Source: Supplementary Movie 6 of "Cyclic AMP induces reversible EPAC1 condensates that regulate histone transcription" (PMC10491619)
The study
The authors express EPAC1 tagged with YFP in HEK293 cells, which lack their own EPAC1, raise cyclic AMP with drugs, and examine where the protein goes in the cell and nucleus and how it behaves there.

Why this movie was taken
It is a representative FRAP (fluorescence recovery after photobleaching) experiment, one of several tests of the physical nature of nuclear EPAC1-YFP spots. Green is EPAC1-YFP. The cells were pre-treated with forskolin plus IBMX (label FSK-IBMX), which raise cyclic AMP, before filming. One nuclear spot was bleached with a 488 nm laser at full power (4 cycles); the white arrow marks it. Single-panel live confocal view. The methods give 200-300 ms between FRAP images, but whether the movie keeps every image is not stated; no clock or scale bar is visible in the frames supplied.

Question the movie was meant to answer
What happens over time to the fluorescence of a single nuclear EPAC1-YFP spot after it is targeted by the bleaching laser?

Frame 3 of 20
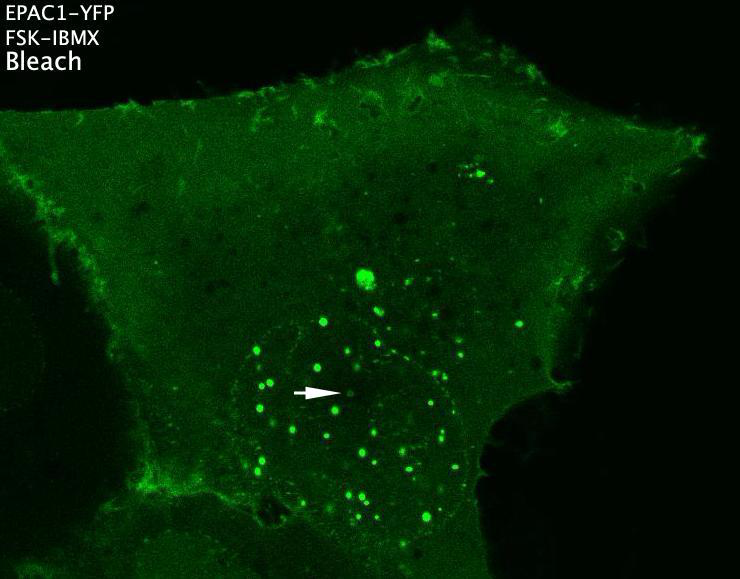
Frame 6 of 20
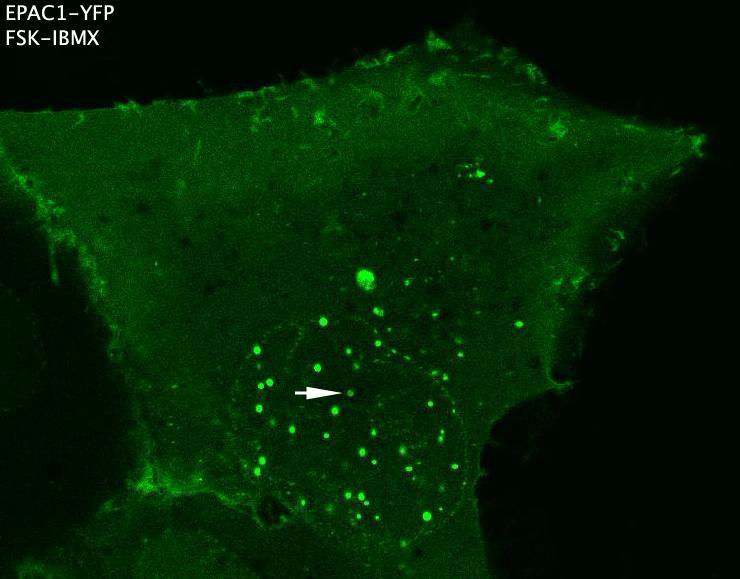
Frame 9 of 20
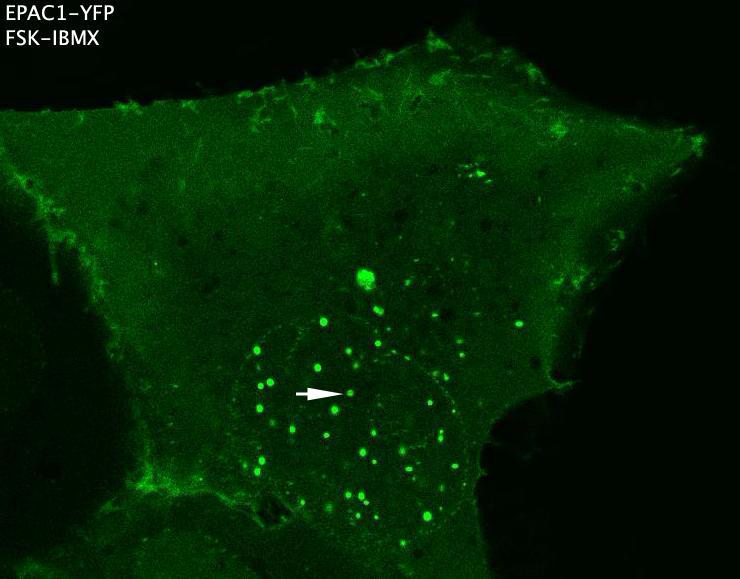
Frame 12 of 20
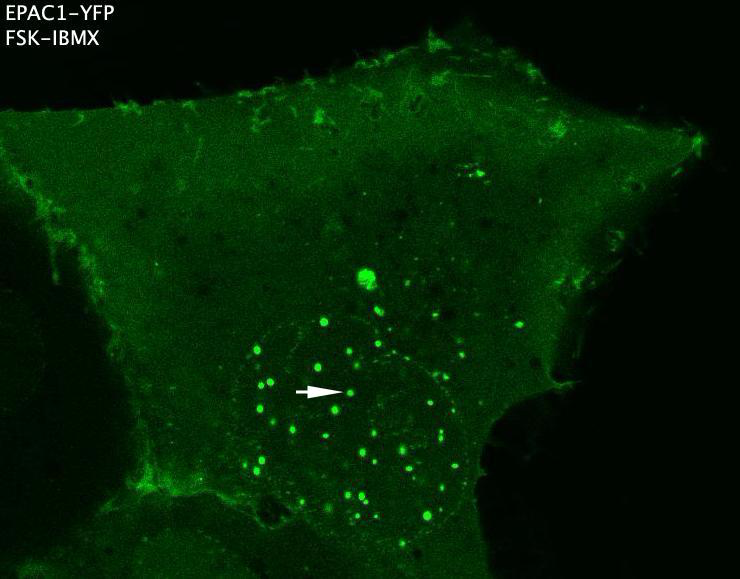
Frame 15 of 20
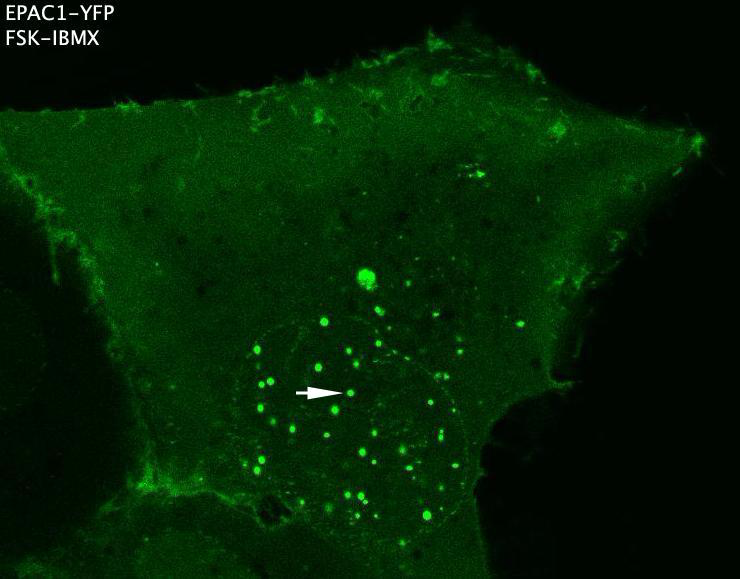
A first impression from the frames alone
The bleached body refills, but distant bodies do not seem to dim with the depleted pool as simple exchange predicts. The target climbs from about a fifth to about 70% of its starting signal and levels off near the depleted nucleoplasm (about 77%). If every body exchanged EPAC1 with that pool at the target's rate, unbleached bodies should drift down toward about 77% over the same frames. My earlier measurements put distant bodies only about 6% down (median), and they look bright to the end, whereas the large neighbour beside the target lost about a fifth. Inference: turnover may differ between bodies, each body may exchange mainly with nearby nucleoplasm, laser exposure may have loosened the target, or new EPAC1 may fill sites freed in the target. The dull explanation is strong: clipped bright pixels hide moderate losses.

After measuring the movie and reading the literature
Unbleached nuclear spots do not share the dimming
In one filmed cell, a laser-bleached EPAC1 spot refilled to about three quarters of its brightness, yet 15 of 16 distant spots in the same dimmed nuclear fluid stayed brighter than that fluid, so the refilled spot's speed does not describe those spots; why is untested.

The tests that would settle the cause (a fixed-cell bleach, a nucleoplasm-only bleach, a second bleach in this nucleus, raw data) cannot be run from this file. What follows is one cell and one bleach.

EPAC1 gathers into nuclear bodies when cyclic AMP rises. The authors bleached one, saw it refill, and concluded that it swaps molecules with dissolved EPAC1. If all bodies did so at that rate, untouched bodies should fade toward the dimmed dissolved pool.

Seen: the target rises from 0.17 to 0.70-0.75 of its start. In-plane nucleoplasm stays at 0.79, while cytoplasm fades only to 0.94 from imaging. Sixteen distant bodies end at a median 0.951, their own surroundings at 0.818. Fifteen of 16 stay clearly above both their surroundings and the exchange prediction; one does not. Other brightness cut-offs give 17 of 18 and 13 of 13. Pixels below clipping give 0.955, and artificial dimming to 0.83 would have read 0.836, so clipping does not explain it, nor does an undepleted local pool.

The size of the mismatch is less certain. After fade correction distant exchange is zero; without it, 0.023 per frame (0.007-0.040), against 0.13 or more for the target. That is roughly 3-fold slower at the least favourable limit. Distant bodies nearer the target ended dimmer, so slow exchange or stray bleaching remains possible.

One detail in the first reading needs correcting: the large neighbour dropped in the bleach frame itself, then rose. Of six nearby bodies dimmed then, three rose to 0.95-1.04, above the fraction left around them, which simple exchange cannot do. The other three did not rise significantly, and one ended below its surroundings. Some rises are late or abrupt, as movement in depth could cause.

Inferred, about 40%: the counted bodies turn over slowly here and much of the target's recovery is tied to its laser exposure, by fluorophore return or loosening. Against it, the target alone fits nucleus-wide exchange as well, and the nearest opened paper finds only 6.5-16% false recovery, for GFP. Body-to-body differences (20%) and measurement error (20-25%) remain.

Bodies dissolve on rinsing in Movie 2 and fuse in Movie 5, so they are not permanently rigid.

The paper plots only the bleached spot (Fig. 2e-f). Its supplements add nothing on this point; the Reporting Summary was unreadable and the source data unavailable. The kind of problem is known; only this instance is new.

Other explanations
1. Real differences between bodies in exchange rate, about 20%. For: distant rate near 0-0.02, target 0.13 or more. Against: only one body was deliberately bleached; its size and peak were like those of other large bodies; among distant bodies, size does not predict the end level (rho 0.003).
2. Measurement, about 20-25%. For: 8-bit export, clipped bright bodies, single plane, body movement in z, gain SD 0.10 between distant bodies. Against: unclipped pixels, unclipped bodies and synthetic dimming keep the result; so do four peak cut-offs.
3. Partial exchange in distant bodies, slower than the target, about 10% as the whole account. For: uncorrected rate 0.023 (0.007-0.040) and dimmer ends nearer the target. Against: fade-corrected estimate is 0.
4. Each body sees only undepleted nearby nucleoplasm, under 5%. Against: measured local pools are at about 0.82.
5. Net growth or filling of freed sites, about 5%. For: some nearby bodies end above their pool. Against: distant gain only about 0.03, within noise.

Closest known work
Nearest: PMC4169462 (opened). Same: fluorescent-protein photoswitching gives recovery without influx, worst for slowly exchanging proteins. Differs: GFP-histone, 6.5-16%, no condensates.
PMC9269098 (opened): FLIP separates fast and slow exchanging aggregates of one protein by loss from unbleached aggregates. Same read-out logic; different protein and repeated bleaching.
PMC9758202 (opened): full FRAP cannot identify the mechanism of a body; does not use distant bodies in the passages read.
PMC13645380 (opened): exchange theory. PMC11335207 (opened): EPAC1 nuclear condensates, no FRAP text found.
PMC11424094, PMC8580480: not opened, abstracts only.
Left as new: only the mismatch, in one EPAC1-YFP nucleus, between the bleached body's recovery and 15 of 16 distant bodies' lack of loss.

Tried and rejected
Clipping as the whole explanation: not supported. Focus or gain step at frame 3: not supported, cytoplasm unchanged and nucleoplasm loss graded. Undepleted local pools: rejected. Offset 0 v 6 and fade correction on/off: conclusion holds, rate ratio changes. Withdrawn: my earlier 'at least about 6 times slower' and the interval 0-0.004; that N=26 set used a loose box reaching outside my nuclear mask. The strict N=16 gives 0.007-0.040 uncorrected. A check distances used swapped target coordinates; redone in a check. In-place recovery as a complete account: not established, 3 of 6 dimmed neighbours do not rise significantly. Rim-first refilling: not resolved. Movies 2 and 5 show bodies dissolving, re-forming and fusing, so they are not permanently fixed, but give no bleach test.

